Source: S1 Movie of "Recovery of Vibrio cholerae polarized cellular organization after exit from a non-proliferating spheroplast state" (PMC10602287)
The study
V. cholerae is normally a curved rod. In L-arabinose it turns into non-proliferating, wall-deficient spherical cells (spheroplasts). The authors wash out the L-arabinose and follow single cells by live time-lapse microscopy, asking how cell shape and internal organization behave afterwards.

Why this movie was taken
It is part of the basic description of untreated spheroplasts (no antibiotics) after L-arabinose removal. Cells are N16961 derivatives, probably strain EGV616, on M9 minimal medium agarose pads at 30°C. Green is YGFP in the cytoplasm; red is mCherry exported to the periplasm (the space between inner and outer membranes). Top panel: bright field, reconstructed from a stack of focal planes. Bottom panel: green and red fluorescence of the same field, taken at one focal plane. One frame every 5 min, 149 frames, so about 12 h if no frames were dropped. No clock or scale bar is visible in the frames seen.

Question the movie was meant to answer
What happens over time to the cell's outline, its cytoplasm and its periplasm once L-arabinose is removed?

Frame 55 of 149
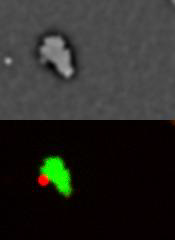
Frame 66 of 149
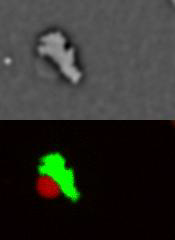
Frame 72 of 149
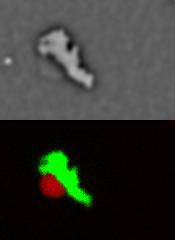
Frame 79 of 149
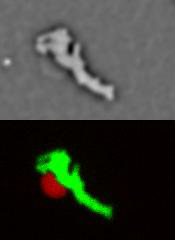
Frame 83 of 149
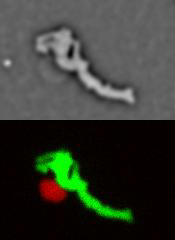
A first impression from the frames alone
After the bleb forms, mCherry is seen almost only in the bleb, while YGFP increases several-fold. Seen: mCherry lines the cytoplasm up to about frame 53, then collects in one flank bleb within about ten minutes. No arm or rod shows visible mCherry for the next 8 h, although total YGFP rises strongly. If mCherry is still made and exported, growing rods should regain a visible rim. Possible causes are that new periplasmic protein keeps draining into the bleb, export or expression has stopped, or the thin periplasm falls below the display range. The first would make the bleb a lasting sink for periplasmic contents; the second would make mCherry a pulse-chase marker of the old periplasm.

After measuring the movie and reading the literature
Cell expels old periplasm label, rods stay dark
In three of three recovering round cholera cells with a red periplasm label that pushed out a bubble, most of the red went into the bubble within about 15-20 minutes and the arms growing out afterwards stayed almost red-free, probably because little new red protein was being made.

Tests that would settle the cause, raw images and bleaching of the bubble or rods, cannot be run on these compressed movies. What follows separates what is seen from what is inferred.

Seen, in 3 of 3 mCherry-labelled cells that expelled a vesicle: red periplasmic protein leaves the cell body and gathers in an outside bubble. Body red falls from 31.6 to 9.6 counts in S1 (frames 53-56), from 41 to 8 in S2 and from 57 to 9 in S3, over 15-20 minutes. Arms and rods then show no clear rim. In S1 they read 2-4 counts; simulated compression alone gives up to 2.7 at frames 80-96, and an added 6 counts is recovered. A bright rim is excluded, a very faint one is not. YGFP rises 3.3-fold after the bubble forms.

Inferred, about 65%: the bubble removes the old red pool and little new red is made. In 2 of 2 two-colour cells red was flat before any bubble existed while green rose about 2.5-fold, so the bubble cannot be the sole cause. The S1 bubble gains at most 18% while YGFP rises about 1.8-fold, then fades. The reporters have different leaky promoters, so their divergence need not reflect envelope biology.

Against a full stop: red outside the vesicle rises 57% in S3 and from 8k to 27k in S1, floor included; rods of a neighbouring S5 colony read about 10 counts over background; rods before L-arabinose are bright in S7 on a separate display scale. S5 expels no vesicle and dilutes too, but keeps a red bulge, so it is a weak control.

The paper already reports the expulsion, and Fig 1A shows this cell with a red vesicle and green-only branches. A condensed periplasm in V. cholerae spheres was known (PMC4401780). The finding is largely ordinary.

One detail is less ordinary. In 3 of 3 cells the red first spreads, with the share near its brightest spot falling to 0.17-0.23, and then that spot jumps 94-157 degrees round the cell in one step. S21 shows the change of site in bright field, as does Fig 3C, whose vesicles the text calls new. Re-mixing of the swallowed pocket with the whole periplasm fits this, but is untested: red totals drop at ejection in S1 and S3, pixels clip, and only one plane was imaged.

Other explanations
Normal or moderate expression hidden by a thin periplasm, one optical section and display range: about 15%. For: faint S5 rods, rising non-bleb sums in S1 and S3. Against: added 6-12 counts are recovered in simulation; S7 rods are bright, though on another display scale. A mixture with the preferred reading is plausible.

Bleb as a lasting sink for newly exported protein: about 10%. For: bleb stays next to cells; S1 bleb gains 15-18%. Against: it does not follow YGFP and later falls; red was flat before it existed. S5, one cell with no vesicle expelled, also dilutes in the body, 47.7 at frame 88 to 9.6-10.8 at 133-135, but it keeps a red bulge (37-42k from frame 97), so it does not cleanly exclude a sink. Bleaching recovery not possible here.

Export block: about 6%. Not tested; retained mCherry might be degraded.

Photobleaching in rods: about 4%. S1 red is flat over the first 50 frames and the bleb loses about 25% late, but synthesis could mask bleaching.

Promoter directly switched by L-Ara: not expected from the stated Pzn and Plac promoters; indirect effects of medium or zinc untested.

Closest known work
Nearest: PMC10602287 (source; opened). Same cell, same red vesicle, green-only branches in Fig 1A; vesicles at a new site after engulfment are also mentioned for FtsK-YGFP and shown in Fig 3C. Left as new: only the quantified uncoupling of the two reporters and the direct view of red spreading through the body before ejection.

PMC4401780 (passages opened): antibiotic-induced V. cholerae spheres condense the periplasm into one compartment (text; S2A Fig legend names CsiV-mCherry). Same pocket; a keyword search for return to rods found no description of its expulsion.

PMC7991099 (opening of abstract only): E. coli walled/L-form conversion; outer membrane focus.

PMC6463199 (opening of abstract only): giant E. coli protoplasts regenerate to rods.

The paper's reference 49 was not opened and may be closer.

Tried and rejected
S1 bleb red appearing to double at frames 54-67: not accepted, clipping and one optical plane. S1 non-bleb red rising 8k to 27k as proof of synthesis: not accepted, but reported as against zero synthesis, since the simulated floor explains only part and green leakage cannot be removed. S7 versus S1 totals: not compared, separate display scaling and clipped crescents. S3 non-vesicle red as "constant": withdrawn, it rises 57% over frames 76-92. S5 as a clean no-bleb control: withdrawn, its red bulge persists. S5 rod signal: seen above background, but rods and gaps do not differ by frame 135, so haze is possible. Nine literature searches returned no paper on this reporter behaviour; my earlier count of eight was wrong.

